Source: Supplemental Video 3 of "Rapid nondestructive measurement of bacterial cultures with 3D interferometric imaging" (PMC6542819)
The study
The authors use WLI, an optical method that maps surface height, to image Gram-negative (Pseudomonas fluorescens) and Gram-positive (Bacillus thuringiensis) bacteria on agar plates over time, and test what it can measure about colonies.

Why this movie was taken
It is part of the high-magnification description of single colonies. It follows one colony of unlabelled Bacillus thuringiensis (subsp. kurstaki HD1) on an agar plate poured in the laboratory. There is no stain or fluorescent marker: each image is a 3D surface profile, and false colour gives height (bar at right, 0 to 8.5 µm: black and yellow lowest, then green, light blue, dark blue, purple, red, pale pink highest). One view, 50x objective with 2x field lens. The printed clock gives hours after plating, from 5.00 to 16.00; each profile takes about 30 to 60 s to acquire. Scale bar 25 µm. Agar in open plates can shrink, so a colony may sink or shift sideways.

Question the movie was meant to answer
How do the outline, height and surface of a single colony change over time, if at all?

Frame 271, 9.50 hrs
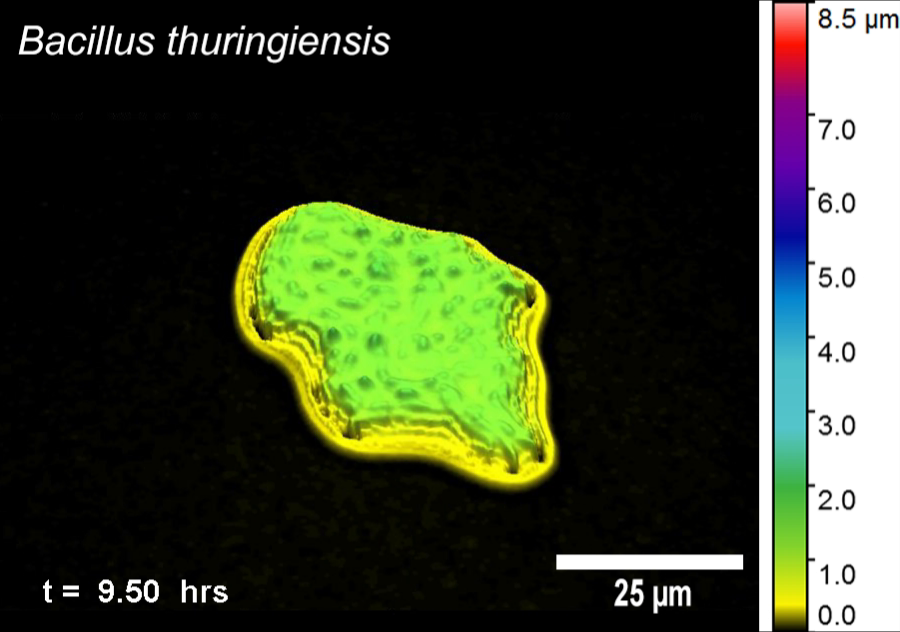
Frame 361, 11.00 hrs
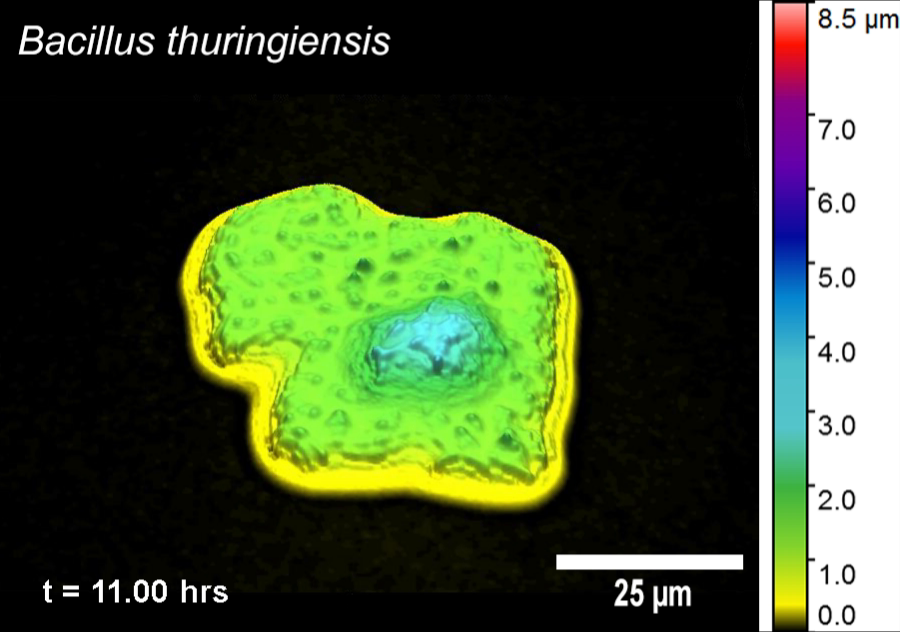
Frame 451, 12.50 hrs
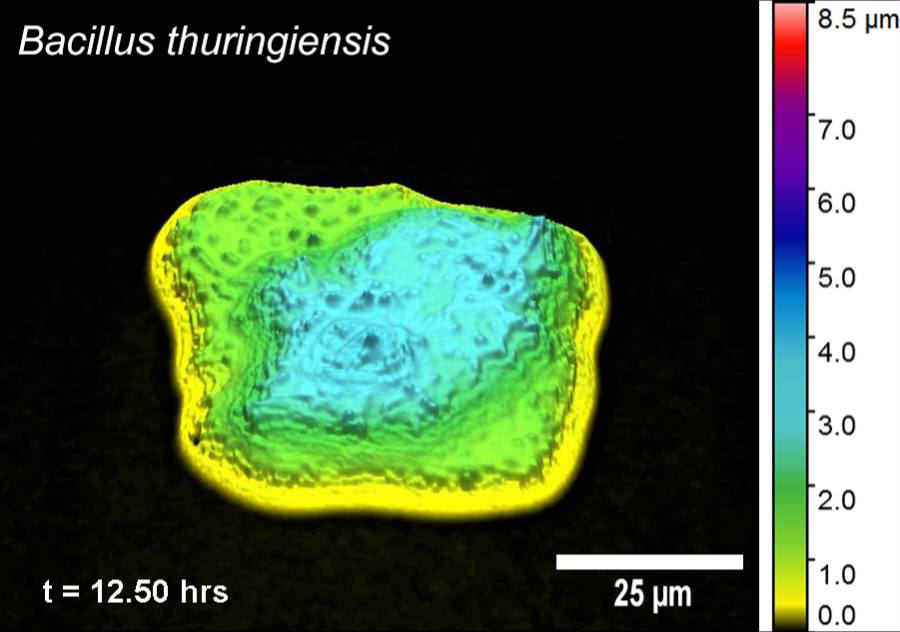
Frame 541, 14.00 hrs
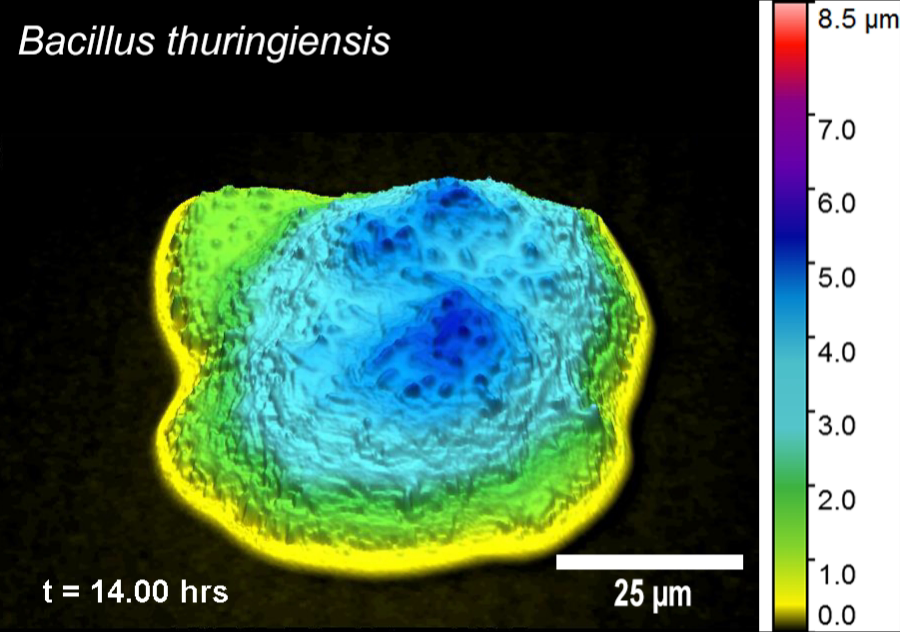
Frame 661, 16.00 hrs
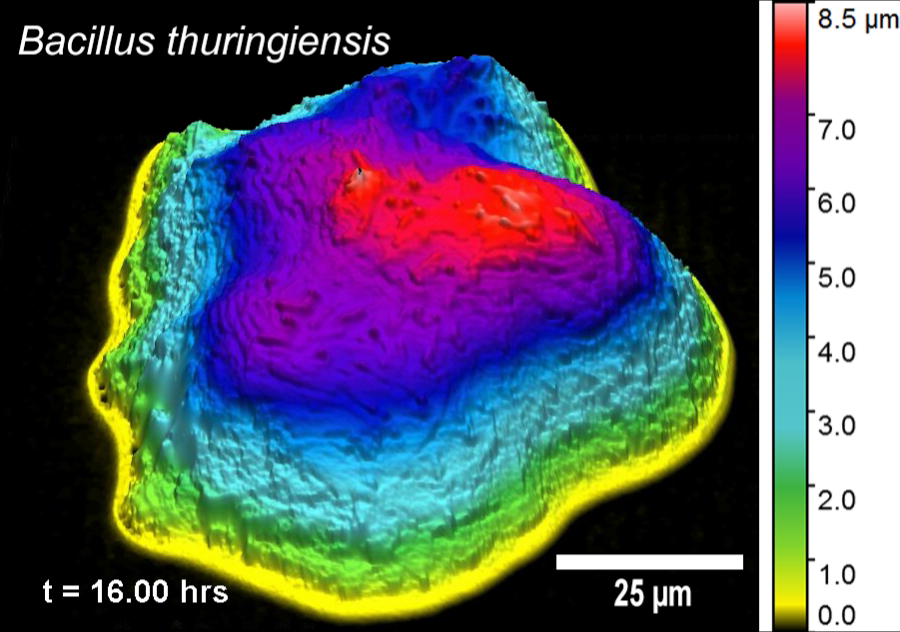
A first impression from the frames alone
The left border stalls for almost 3 h and then lets go, which accounts for much of the late speed-up in spreading. Seen: from about 12.5 to 15 h the border of the upper-left lobe stays within roughly 2 µm, while the right border advances about 11 µm. After 15.25 h the left flank moves out by several µm in 0.75 h. The right border moves only slightly faster than it did between 14 and 15 h (about 5 then 6 µm/h). The jump in widening rate therefore comes largely from the left side starting to move as upper tiers bury the thin lobe. Also notable, the broadest area near one cell high has the slowest border, the opposite of what a simple rim-driven model predicts. Inference: cells in the lobe may be strongly adhered, on drier agar, or dividing slowly until the load from piled cells or liquid overcomes adhesion. A sideways shift of the agar could produce part of the left-right contrast.

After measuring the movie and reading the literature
Image shift mimics a stalled, then freed colony edge
One side of a bacterial colony seems to stop for hours and then lurch outward, but tracking faint texture on the agar shows the whole picture slid one way and then back; most of that side kept creeping, and the late speed-up came at least as much from the opposite side.

Two tests could not be run: no other high-magnification B. thuringiensis colony is available, and stage or agar motion could not be separated from alignment done when the video was made. What follows concerns one colony and one final interval.

On the screen the first reader is right. The upper-left border stays within about 2 µm from 12.5 to 15.25 h, then moves 4.5 µm by 16 h, while the right-middle border gains about 14 µm by 15.25 h.

A border position means something only if the ground is still. The dim agar around the colony carries enough texture to check, and it moves: about 2.8 µm right from 12.5 to 14.75 h, then 2.0 to 2.4 µm left before 16 h. The last step is weakest. The single pair peaks at 0.165 against nulls up to 0.106; stacking five earlier profiles gives 0.121 against nulls of 0.047 to 0.064. Individual tests range from -11 to -25 pixels.

Placed back on the agar, the left border does not stop for three hours: 0 of 19 rows advance less than 1 µm, against 3 of 19 on the raw screen. Nor does it let go as one. Rows that more than double in speed fall from 18 of 19 to 8 of 19. The right front's share of the late increase rises from 0.21 to 0.79 for the best single-pair shift and 0.64 at -14 pixels, near the stacked estimate; it would be about half at -11. The left therefore does not account for most of it unless the shift was smaller than nearly all tests indicate.

Against my reading, 3 of 19 rows in the middle of the lobe still gain only 0.3 to 0.5 µm between 13.75 and 15.25 h, then move at about 2 µm/h. Three upper-right rows behave alike, so this may be ordinary uneven spreading or an effect of the tilted view. The rule that the thinnest margin is slowest also fails: its sign differs between flanks and intervals.

Adhesion, dry agar, slow division and load were never measured. The source paper says open agar shrank, the colony shifted laterally, and movies were aligned in Photoshop. Figures 3 and 4 show this colony but give no border by side. The one comparable movie, of Pseudomonas, has almost no sideways drift and no one-sided stall. Local pinning of fronts is known on patterned agar. I judge the three-hour stall and left-led release mainly an image-shift artefact, probability about 0.87.

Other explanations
1) Strong adhesion, then release under load (first reader). For: the upper-left sector is slowest, with 3 of 19 rows near-stalled for 1.5 h and faster once the thin shelf is covered. Against: no row stalls for 2.75 h, upper-right rows show the same pattern, only 8 of 19 left rows more than double their speed, and one 45-min gap carries it. Untested: no adhesion or load measure. 0.05 for the late widening; about 0.15 for part of the local slowing.
2) Genuine uneven front speed from friction, chain orientation or agar roughness. For: registered band speeds differ about sevenfold. Against: no substrate measure. 0.6 for the residual.
3) Growth diverted upward as layers cover the lobe. For: the low shelf beside that border shrinks. Against: shelf width and speed have no consistent relation. 0.3 for the residual.
4) Rendering artefact. Smooth patches on the lower-left slope at 16 h look like filled-in missing heights, but lie inside the border; the shift is seen in agar away from the colony. Tilt, occlusion and border slope may affect the upper rows on both sides. 0.05 as sole cause of the stall and release; not excluded for the 3-row near-stall.
5) Agar contraction: left and right strips converge by about 2.7 µm from 10 to 16 h. Plausible; perspective is not excluded.

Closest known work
Nearest for the explanation: PMC6542819 (source, opened), the same colony, reports lateral shift and Photoshop alignment, and whole-colony area and volume only. Left as new: only the size and timing of the shift in this movie and the correction it imposes.
Nearest for the biology: PMC6513619 (passages opened), range fronts locally 'pinned' on patterned agar, with free stretches later growing into pinned ones. Same idea; it uses engineered roughness, and pinning is not shown here.
PMC5856753 (passages opened): heterogeneous, dynamic adhesion affects microcolony shape and second-layer onset in E. coli and P. aeruginosa confined under gel; no late release in the passages read.
PMC3498271 (passages opened): an E. coli second layer forms centrally and the outer monolayer ring settles near 20 µm; here the low shelf is uneven.
PMC6533293 (search opening only): chaining B. subtilis, stress and friction drive edge instability.
PMC11355451, PMC5449445 (search abstracts only): frame misalignment is a known time-lapse problem.

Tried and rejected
1) Whole-colony masks clipped the front and top; replaced by row-wise flank crossings at two thresholds.
2) First agar correlation gave weaker late peaks; repeated with contrast normalisation, split strips, long baselines, mirrored nulls, injected shifts and a five-profile stack.
3) Finding rendered field edges, to separate sample motion from video alignment, was too noisy; so the cause of the shift stays untested.
4) Speed against shelf width changed sign; the inverse relation was dropped.
5) Front strip and the lower-right quadrant for 15-16 h gave spurious peaks and were not used.
6) My first claim of a fixed 83-85% right-hand share was replaced by a range, because it depends on the last shift and on threshold.

